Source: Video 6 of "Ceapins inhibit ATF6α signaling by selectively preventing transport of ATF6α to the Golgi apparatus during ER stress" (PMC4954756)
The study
ATF6α is a membrane-bound transcription factor of the endoplasmic reticulum (ER). During ER stress it is carried to the Golgi apparatus and cut there, and the released N-terminal piece enters the nucleus. Ceapins are small molecules found in a screen as inhibitors of ATF6α signalling. The authors film tagged ATF6α in living human cells to learn which step is affected.

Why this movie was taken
It is the condition with active Ceapin-A7 (1 µM according to the video legend) and no ER stressor; companion movies show vehicle, stressor alone, and stressor plus Ceapin. U2-OS osteosarcoma cells stably express GFP-ATF6α at low level. The single greyscale channel is GFP, which reports full-length ATF6α and, if it is cut, its N-terminal fragment. Spinning disk confocal, 37 °C, one frame per minute. The printed clock runs from -4 to 140 min; compound was added just after the frame marked 0. No scale bar is visible in the frames supplied.

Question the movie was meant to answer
Does Ceapin-A7 by itself, without ER stress, change where GFP-ATF6α is in the cell, and if so how and when?

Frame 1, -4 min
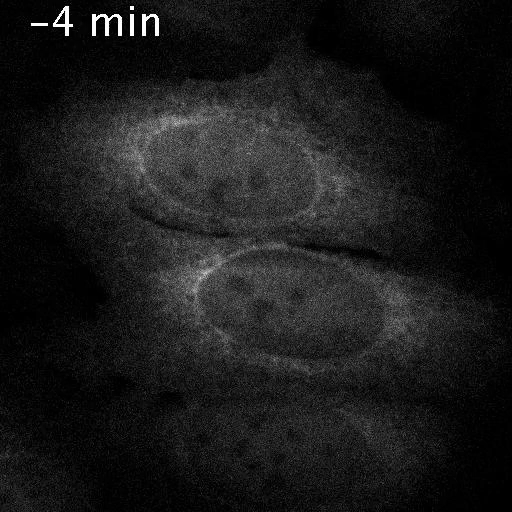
Unstressed U2-OS cells hold GFP-ATF6α mainly in the ER, the membrane network that continues into the outer nuclear envelope. In two neighbouring cells the reporter traces the nuclear rims and fades outward through a diffuse perinuclear haze, as expected for a protein spread through ER membrane; the fine tubules are not resolved at this low expression. A third, dimmer cell lies beside them, so expression level or focal position differs between cells.

From other work, the ER chaperone BiP and disulfide-linked oligomers help retain resting ATF6α. During ER stress it enters COPII vesicles and reaches the Golgi, where the site-1 and site-2 proteases cut it, and the freed N-terminal piece switches on chaperone genes in the nucleus. Because GFP reports both forms, location is the readout: ER, a juxtanuclear Golgi patch, or nucleus.

The nuclei already carry a modest, even signal that spares dark patches, probably nucleoli. This could be fragment from low basal cleavage, or free GFP, autofluorescence or out-of-focus light, so only a later change in it would be informative. I see no distinct Golgi patch or bright foci before compound. Ceapin-A7 will now test whether the inhibitor itself moves ATF6α without stress.

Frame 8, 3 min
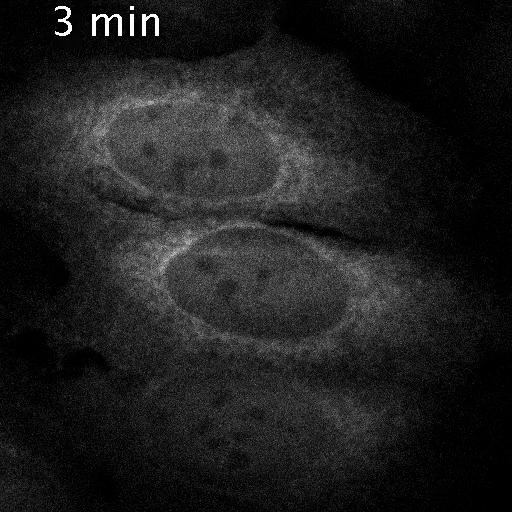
GFP-ATF6α stays in the ER through the first three minutes of Ceapin-A7. In both brighter cells it still traces the nuclear envelope and spreads into the perinuclear ER, with no distinct foci or Golgi-like patch above the noise. The nuclei remain evenly filled apart from the probable nucleoli and show no clear gain over the surrounding ER, so there is no sign of newly released fragment arriving there.

All three cells shift together after compound addition, so this is movement of the dish or stage rather than migration. The slightly crisper ER around the nuclei fits a small focus change that came with it.

Adding the compound therefore has not caused immediate, stress-like export to the Golgi. That does not yet show Ceapin-A7 is inert toward resting ATF6α: the drug probably still needs time to mix, enter the cells and reach its target, and small or sparse clusters could be hidden at this low signal.

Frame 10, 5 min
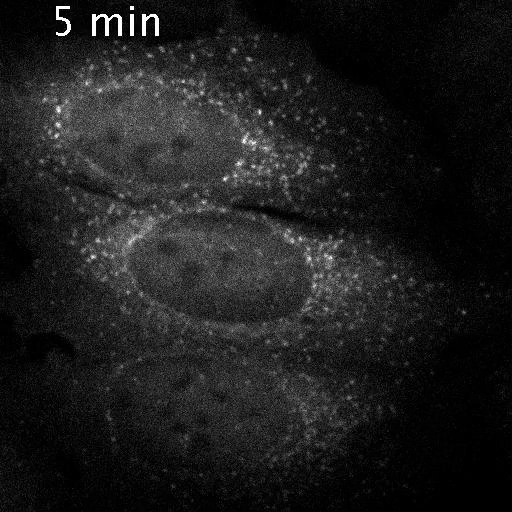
GFP-ATF6α abruptly gathers into many small foci in all three cells, so Ceapin-A7 reorganises the resting protein without stress. At 4 min the perinuclear ER is only slightly grainier; by 5 min foci crowd beside the nuclei, lie along the nuclear envelope and scatter outward. The ER haze dims, as does much of the upper cell's nuclear rim, which fits existing molecules being concentrated. New GFP could not be made and mature in a minute, and focus change alone would not explain foci replacing the haze while nuclear detail remains.

The foci are dispersed rather than joined in a Golgi patch, and the nuclei show no clear gain, so nothing here indicates cleavage. Their near-synchronous onset suggests drug reaching a threshold and driving cooperative clustering or capture. Later work found that Ceapins tether ATF6α to the peroxisomal protein ABCD3, which could explain the scattered dots; without markers, ER exit sites or vesicles remain possible.

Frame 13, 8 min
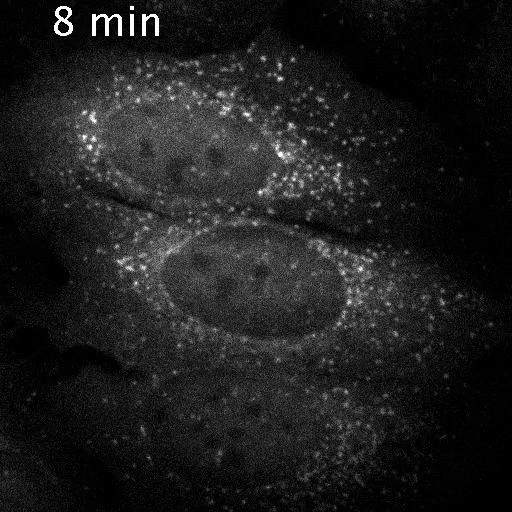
The sudden clustering of GFP-ATF6α is largely complete within about a minute of its onset: foci multiply and brighten most between 5 and 6 min, then change little up to 8 min. They are now better separated from the surrounding ER, most clearly at the two ends of the upper nucleus, while the dim third cell keeps sparser, fainter foci. Resting ATF6α probably continues to diffuse through the ER membrane and is retained where it meets a cluster. Small focus shifts make individual minutes look sharper or softer, but the foci stay well above their 5 min level.

The foci hold the same broad arrangement around each nucleus and do not converge on a Golgi patch, which argues against a wave of Golgi-bound transport. Capture looks incomplete, because the middle cell still shows ATF6α in its nuclear envelope and adjacent ER. The few dots over the nuclei probably lie in membrane above or below them. Nuclear signal does not rise, so there is still no sign of released fragment.

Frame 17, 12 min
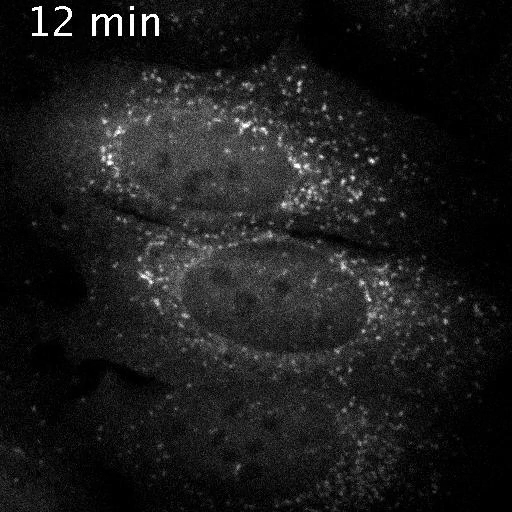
ATF6α clusters now mature rather than spread to new places. Foci at the two ends of the upper nucleus keep their places minute to minute, and some beside that nucleus and the left flank of the middle one now touch as short, bright rows or elongated clumps. Neighbouring clusters may be meeting along a shared ER sheet or tubule, or several could be lying on one underlying organelle; one-minute sampling cannot separate fusion from close packing.

The middle cell keeps a pool of ATF6α outside the foci: its nuclear envelope remains a fairly continuous line through 12 min, about as distinct from the nucleus as before compound, with a few beads along it. The upper cell lost most of its rim when foci formed, so the two cells differ in how completely they clear this membrane. Different expression, or how many capture sites lie close to the envelope, could explain that.

Foci that remain dispersed and persist this long fit retention better than vesicles in rapid transit. No compact Golgi patch forms and nuclear signal does not clearly rise, so Ceapin-A7 still looks like it sequesters ATF6α without triggering its processing.

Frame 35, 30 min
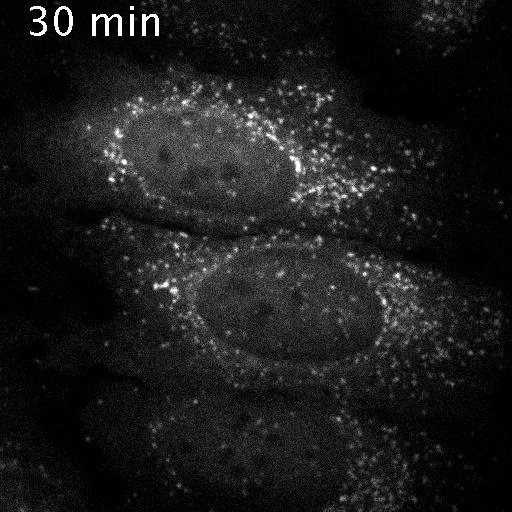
Ceapin-A7 now holds GFP-ATF6α in a clustered state that still strengthens slowly: after the rapid gathering at 5 min, the number of foci changes little over these 18 minutes, but more of them become bright. A bright clump on the left flank of the middle cell persists and becomes more compact, while foci at the right end of the upper nucleus shuffle, some lying as short rods against the envelope by 30 min. Clusters probably move with the ER or an attached organelle and sometimes meet, but individual foci cannot be followed reliably at this spacing.

The middle cell, which kept the most ATF6α outside the foci, is now losing some of it. Its nuclear rim, still distinct to about 16 min, is thinner and partly beaded by 30 min as the haze beside it dims, as expected if diffusing protein continues to be captured. Focus could contribute, and the residue could be unbound ATF6α or newly made protein.

Across all three cells the foci stay dispersed, with no compact Golgi patch, and nuclear signal shows no sustained rise. Prolonged clustering therefore still brings no visible sign of processing.

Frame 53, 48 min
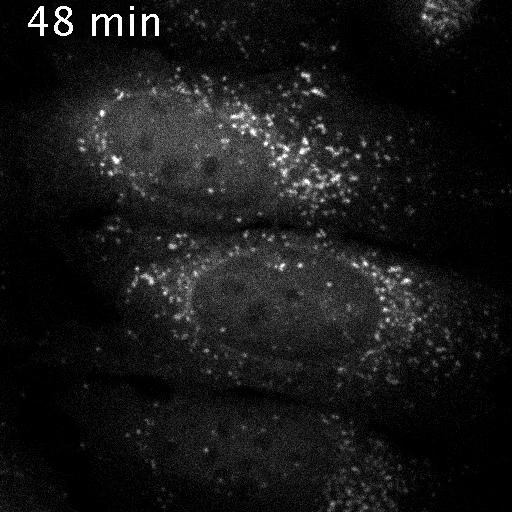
The clustered state holds but slowly coarsens: GFP-ATF6α is gathered in about as many foci as at 30 min, but a larger share are bright, compact clumps, most clearly beside the right end of the upper nucleus and at both ends of the middle one. Small clusters may be packing together, or larger ones may be gaining protein from the ER. Foci seem sparser at 48 min itself, but the upper nucleus has a blurrier right edge there, so that is probably focus.

The contacts remain dynamic. Rods lying against the upper envelope at 30 min have given way to separate dots by about 39 min, so at least some were close-packed foci rather than permanently fused bodies. The upper nucleus and its foci shift together relative to the middle cell, suggesting that the clusters travel with the perinuclear ER or organelles.

ATF6α still forms no compact Golgi-like ribbon, although Golgi overlap in the crowded juxtanuclear zone cannot be excluded without a marker. Nuclear signal does not rise, giving no evidence of processing.

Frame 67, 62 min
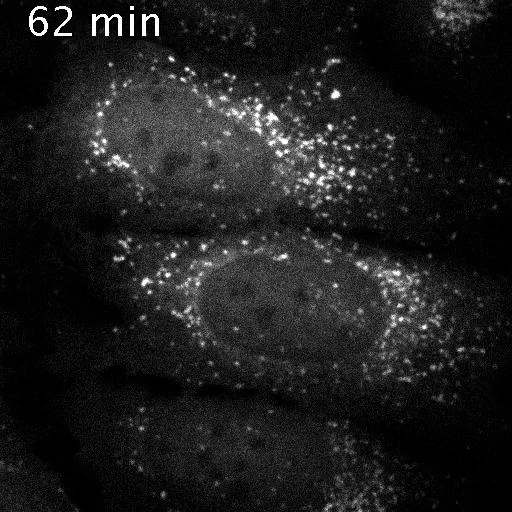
Ceapin-A7 keeps GFP-ATF6α clustered past an hour, and the clusters keep rearranging within a stable overall distribution. The clearest remodelling is in a bright group away from the upper nucleus, on its right-hand cytoplasmic side: it appears as a bent rod at 50 min and a straighter one at 53 min, then by 60–62 min a compact, bright spot stands out, with a dimmer elongated piece nearby. Close-packed foci may have condensed there, or an elongated ER element or organelle may have rounded up or turned on end.

The slow coarsening continues: many small, separate foci remain beside the upper nucleus, but large clumps become a little more common while the number of foci hardly changes. Clusters are therefore packing or gaining protein rather than replacing all the small foci.

The middle cell keeps a faint nuclear rim, consistent with a persistent pool outside the foci. The foci form no single Golgi-like ribbon, and the nuclei are about as bright as at 12 min, so processing of ATF6α remains undetected.

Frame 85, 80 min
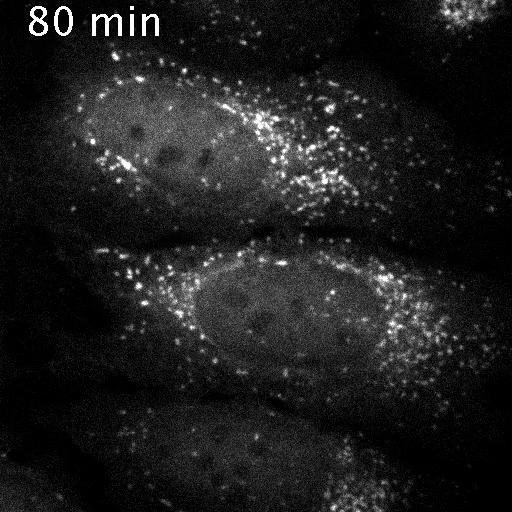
Ceapin-A7 keeps GFP-ATF6α clustered, and the slow remodelling now follows the nuclear envelope. At the lower left of the upper nucleus, a group of separate foci draws into a bright rod by about 68–74 min that still lies against the envelope at 80 min, and foci along its upper right edge line up into a streak. Clusters are probably packing along a flattened ER sheet or the outer nuclear membrane. A short row also crosses this nucleus from its edge toward a nucleolus, perhaps marking an envelope fold or ER above or below the nucleus. Foci in the upper cell are also more polarised: about 70% now lie toward or beyond the right end of the nucleus, against half at first.

The compact spot I described at 62 min has become dimmer and irregular, almost hollow, so it was not a lasting condensation.

All three nuclei are now about 15% brighter than in the first hour, while the nucleoli stay dark and the haze below the middle nucleus does not rise. This could be a little ATF6α fragment from basal cleavage, free GFP, or a change in focus or nuclear thickness. Because nuclei also brighten in the companion vehicle movie, it does not show that the drug triggers processing. No distinct Golgi ribbon forms.

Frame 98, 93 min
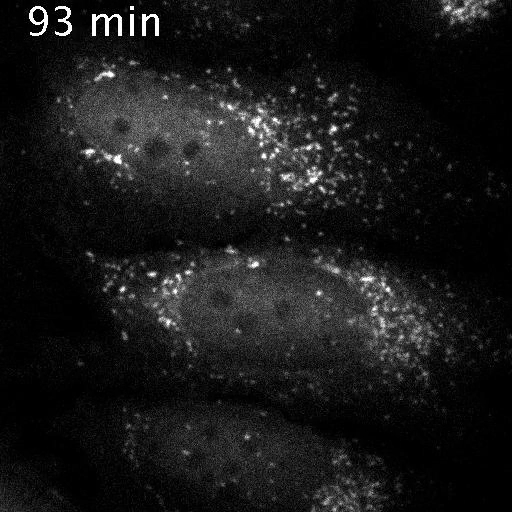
Ceapin-A7 still holds GFP-ATF6α in dispersed clusters, and the clusters remain mobile within that stable distribution. In the middle cell, a short bright rod on the upper envelope slides along it by most of a nucleolus-width between about 82 and 88 min and becomes more compact, while the nucleoli and a bright focus over the nucleus keep their relative places. The cluster is therefore not fixed to one point on the nucleus; it could be moving within the outer nuclear membrane or with an organelle lying against it.

Packing also continues at the left pole of the upper nucleus, where scattered foci give way to a bright elongated clump by 89–93 min. The rod I described along its lower left edge has become linked clumps, so it was not a fixed filament.

Fewer rim beads at 93 min could partly reflect focus, since that nuclear edge also softens. The middle cell keeps a faint partial rim and no compact Golgi patch appears. The nuclei hold their modest gain over the first hour without clearly adding to it, so there is no burst of fragment.

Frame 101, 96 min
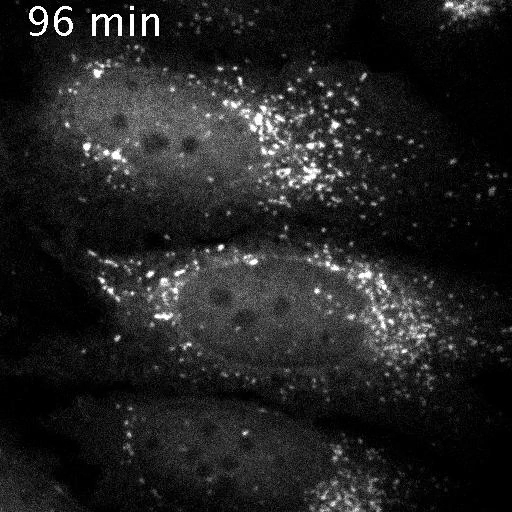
Ceapin-A7 still holds GFP-ATF6α in dispersed clusters, and these three minutes bring local rearrangement rather than a new phase. Foci sharpen in all the cells at once between 95 and 96 min, while the middle cell's nucleoli also become crisper, so a focus change explains this better than a burst of new capture. The beads and faint line along that cell's nuclear envelope are clearer too, which supports focus as the reason fewer beads were visible at 93 min.

Some packing does change. At the left pole of the upper nucleus, the elongated clump shortens into a compact spot with separate dots nearby, so it was probably a temporary alignment of clusters. On the middle cell's left flank, scattered foci now form short rows toward the cell edge, perhaps along ER tubules or organelles, although focus may have brought existing rows into view.

ATF6α forms no single Golgi-like ribbon. The nuclei brighten in step with the foci, so this interval cannot show a separate nuclear gain; over the longer run, however, all three are now about a quarter brighter than in the first hour.

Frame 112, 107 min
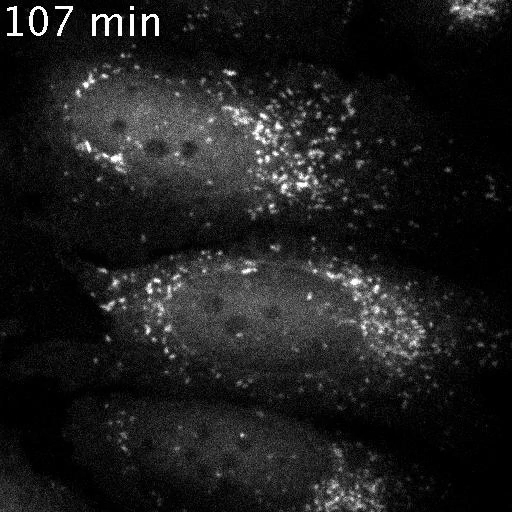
Ceapin-A7 still keeps GFP-ATF6α in dispersed clusters, and over these 11 minutes the clusters rearrange without changing overall state. At the left pole of the upper nucleus, the compact spot gives way by about 100 min to a beaded arc along the envelope that lasts to 107 min, so clusters there pack and spread reversibly. The rows on the middle cell's left flank also break into shorter clumps as the nearby cell edge appears to draw inward.

The middle nucleus drifts slightly toward that flank. A focus overlying it travels with the nucleoli, whereas the short rod on its upper envelope lags behind. The overlying focus is probably coupled to the nuclear surface, while the rod can slip along it, perhaps held by adjacent ER or an organelle.

The brief brightening near 102 min affects several cells and fades, which fits focus better than new capture. Beneath that fluctuation the nuclei keep gaining: all three are now about 30–50% brighter than in the first hour, with dark nucleoli. Slow basal release of fragment, accumulating free GFP or focus could each contribute. A partial rim remains, and no Golgi-like ribbon appears.

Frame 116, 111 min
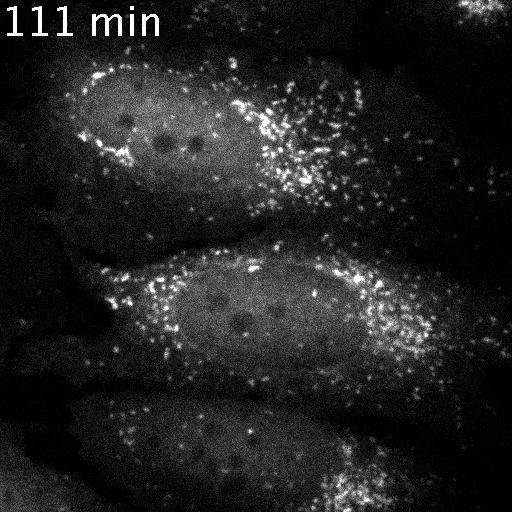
Ceapin-A7 still holds GFP-ATF6α in dispersed clusters, and these four minutes bring only local turning and packing. Much of the apparent movement is a shift shared by all the cells. Once that is allowed for, the middle cell's envelope rod and the focus over its nucleus both keep their places relative to the nucleoli. The rod is therefore not slipping along the envelope now, so the sliding seen earlier is intermittent.

The quickest change is just above the upper nucleus, where a short lateral rod becomes a compact, slightly upright spot between 107 and 108 min. A small organelle or ER element carrying clusters could have turned, or two adjacent foci could have rearranged. At the right end of that nucleus, several clusters lie around a dim centre as a loose ring about as wide as a nucleolus, clear at 107 min and less distinct by 110–111 min. The beaded arc at the left pole draws partly into a short clump, while the linked clumps along the lower left edge persist.

The middle cell keeps its faint partial rim, and no Golgi-like ribbon forms. The nuclei keep the brightness they have gained since the first hour, with no sudden step.

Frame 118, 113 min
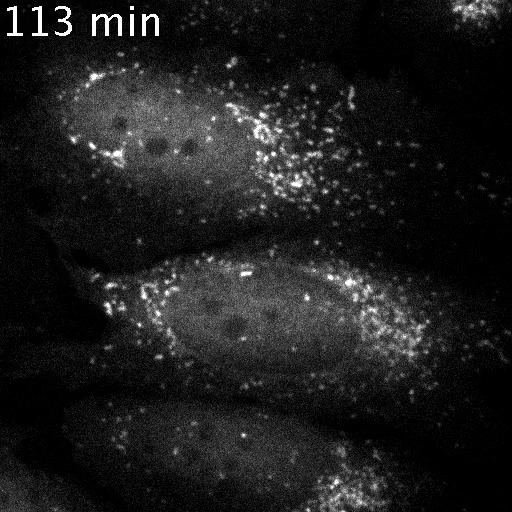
Ceapin-A7 still holds GFP-ATF6α in dispersed clusters, with only local rearrangement in these two minutes. The clearest change is at the right end of the upper nucleus, where the loose ring of clusters, blurred into a clump around 110–111 min, becomes distinct again at 112–113 min with a dim centre. The ring is about as wide as a nucleolus, so it is probably several foci around a loop of ER or an unlabelled organelle rather than one small peroxisome. Its reappearance at the same place fits a lasting arrangement better than chance packing, although focus accompanying the shared shift of all cells at 113 min probably affects how clear it looks.

The spot above the upper nucleus rounds up and then lies obliquely, so it is still turning or changing shape. The middle cell's envelope rod and the focus over its nucleus keep their places relative to the nucleoli. No Golgi-like ribbon forms, and the nuclei do not gain further in this short interval.

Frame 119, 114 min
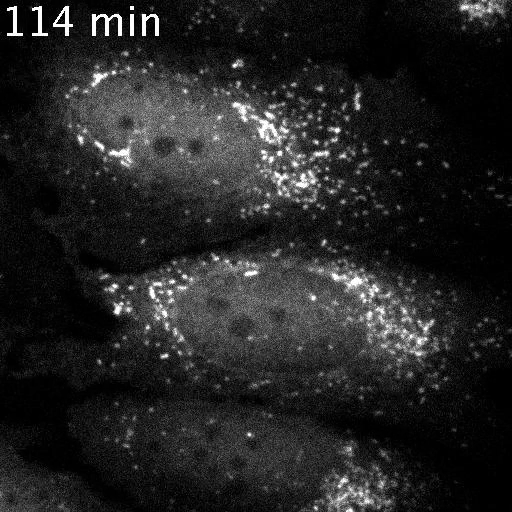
Ceapin-A7 still holds GFP-ATF6α in the same dispersed clusters, and this minute brings no new phase. Foci look brighter and crisper in all the cells at once as the whole field shifts, and the nucleoli sharpen too, so focus explains this better than a burst of capture.

The ring at the right end of the upper nucleus survives the shift. It keeps its dim centre but becomes more oval, and its upper side now seems joined to the row of clusters along the envelope. Its persistence makes a purely chance arrangement of foci less likely and favours clusters held around a deformable ER loop or organelle, although sharper focus could exaggerate the connection.

The linked clumps along the lower left of that nucleus and the middle cell's envelope rod keep their places relative to the nucleoli. The nuclei brighten only in step with everything else this minute, though they remain well above their first-hour level. No Golgi-like ribbon appears, so retention in clusters continues.

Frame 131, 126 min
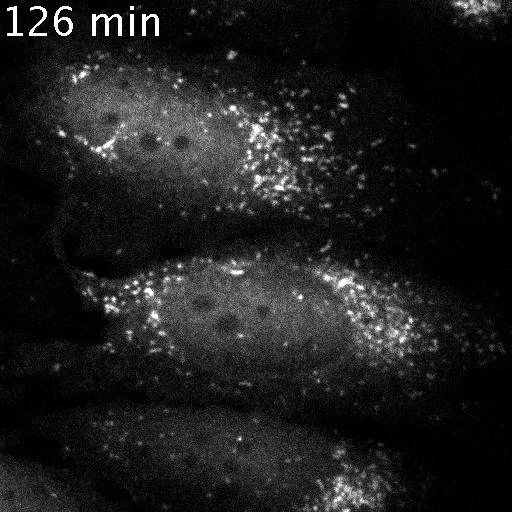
Ceapin-A7 still holds GFP-ATF6α in dispersed clusters past two hours, while groups of clusters form and come apart within minutes. The ring at the right end of the upper nucleus changes shape but keeps a dim centre to about 122 min, then narrows and becomes hard to tell from the packed foci around it. In the cytoplasm beyond it, an upright rod lengthens and bends, then separates into dots by 126 min. Foci on the middle cell's left flank briefly arch together around 118–120 min before scattering. Moving ER or organelles probably carry small, lasting clusters into these shapes.

At the upper nucleus's lower left, the linked clumps become a thin, branched line reaching across the nucleus toward the nucleoli. It persists for several minutes, favouring ATF6α clusters along a nuclear envelope fold. The middle cell's envelope rod keeps its place relative to the nucleoli.

Foci soften at 126 min, probably from focus. The nuclei are now about half again as bright as in the first hour in all three cells, with dark nucleoli and no matching rise in the haze below the middle nucleus. Basal release of fragment or free GFP could explain this; no Golgi-like ribbon accompanies it.

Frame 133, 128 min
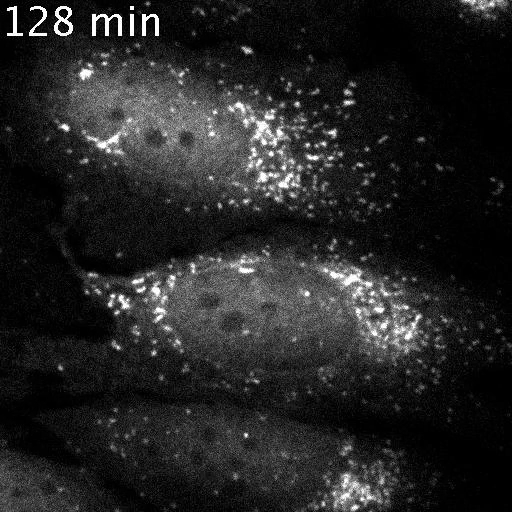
Ceapin-A7 still holds GFP-ATF6α in dispersed clusters, and these two minutes bring local packing rather than a new phase. Foci and the cytoplasm between them become clearer in all the cells by 128 min, and the middle cell's faint upper rim reappears. A recovery this fast fits returning focus rather than new capture. The rim also shows that some ATF6α remains outside the clusters.

At the left pole of the upper nucleus, an elongated clump draws into a compact spot through 127 min, repeating the reversible packing seen there before. The branched line at its lower left keeps its arm toward the nucleoli, but its outermost focus now looks more separate, as expected if discrete clusters line a probable envelope fold. On the middle cell's left flank, some foci form short rods near the nucleus, though sharper focus may contribute.

The nuclei show no further gain within this interval but stay about half again as bright as in the first hour. No Golgi-like ribbon forms.

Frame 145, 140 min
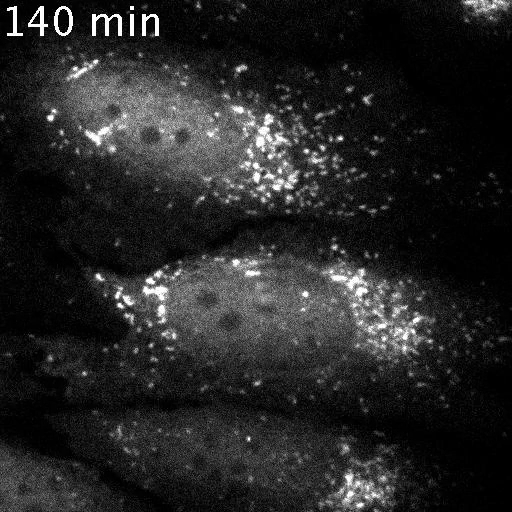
Ceapin-A7 still holds GFP-ATF6α in dispersed clusters at 140 min, while membrane or organelles carrying them keep moving. The middle cell's envelope rod gradually slides about half a nucleolus-width relative to the nucleoli, back toward where it lay before its slide at 82–88 min, while the focus over the nucleus keeps its place beside them. That supports intermittent slipping of some clusters along the nuclear surface.

At the left pole of the upper nucleus, the compact spot opens into short rows and then a thin line by 140 min, again showing reversible packing. On the middle cell's left flank, foci collect into an angled row hugging the nuclear edge by 134 min and largely stay there, perhaps along a shared ER sheet.

No Golgi-like ribbon appears, but all three nuclei end about 60–80% brighter than in the first hour. Ceapin-A7 alone therefore moves resting ATF6α from diffuse ER into foci within about five minutes and keeps it there, without a visible Golgi stage. The late nuclear gain could be fragment from basal cleavage, free GFP or focus; nuclei also brighten with vehicle, so it cannot be credited to the drug. The foci's identity needs organelle markers, and this movie cannot test whether clustering blocks export during stress.

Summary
ATF6α rests as a membrane protein of the ER. During stress it normally reaches the Golgi, where proteases release its nuclear fragment. Before Ceapin-A7 and through 3 min, GFP-ATF6α traces the nuclear envelope and fades into perinuclear ER. The ER becomes slightly grainier at 4 min, and at 5 min foci appear in all three cells as the ER haze dims; most of the gathering is done by 6 min. This is too fast for new GFP to be made and mature, so existing protein must have gathered, probably by diffusing through the membrane and being retained. The foci then persist to 140 min. Their number changes little, but large clumps slowly become more common, and rows, rods and a ring (about 105–122 min) form and break up, perhaps carried by moving ER or organelles. The middle cell keeps a clear nuclear rim to about 16 min and a faint partial one afterwards, so capture there is slower and incomplete. From about 70 min the nuclei slowly brighten. Later work shows that Ceapins tether ATF6α to the peroxisomal protein ABCD3, and that the foci overlap peroxisomes (PMC6588346); without markers, this movie cannot identify them.

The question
Yes: Ceapin-A7, with no stressor added, moves GFP-ATF6α from diffuse ER into many foci, starting at 4–5 min, and they persist to 140 min. The frames at -4, 3, 5, 12 and 140 min show it. The companion vehicle movie shows no such burst of foci, which supports attributing it to the drug.

The consequence is only partly answered. No compact Golgi ribbon appears, whereas stressor alone produces a juxtanuclear patch within about half an hour in the companion movie; still, crowded foci here could hide some overlap. Nuclear signal is flat for the first hour after a small early bump shared with the surrounding haze, then rises in all three cells, ending about 60–80% above the first-hour level with dark nucleoli. Basal fragment, free GFP or focus could each contribute. Vehicle nuclei also brighten, so the rise is not evidence that the drug triggers or fully blocks processing. The foci's identity and the block of export during stress are untested here.

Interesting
1. Clustering begins almost synchronously, within about a minute, in cells of different brightness. This could reflect cooperative capture once drug crosses a threshold, or simply drug arrival. The timing is certain, the cause is not. In the companion washout movie foci form within minutes of Ceapin-A7 and are mostly gone less than 20 min after washout begins, so capture is reversible. A dose series with faster imaging would separate the explanations.

2. The upper cell's foci become polarised: about half lie toward or beyond one end of its nucleus at first and about 70% by 80 min, while the middle cell keeps foci at both ends. The upper nucleus also drifts away from its neighbour, so foci may be left on its trailing side, or ride organelles drawn toward the centrosome. I am fairly sure of the redistribution, not of its cause. Centrosome, Golgi and peroxisome markers, with and without nocodazole, would test it.

3. Clusters line up along the nuclear envelope, including a branched line near the upper nucleus's nucleoli after about 118 min, and the middle cell's rod slides most of a nucleolus-width at 82–88 min and drifts back after 126 min. Clusters may occupy outer-nuclear-membrane folds or organelles pressed against them. The slipping is fairly sure; the location is a guess. Z-stacks with lamin and peroxisome markers, or correlative electron microscopy, would distinguish these.

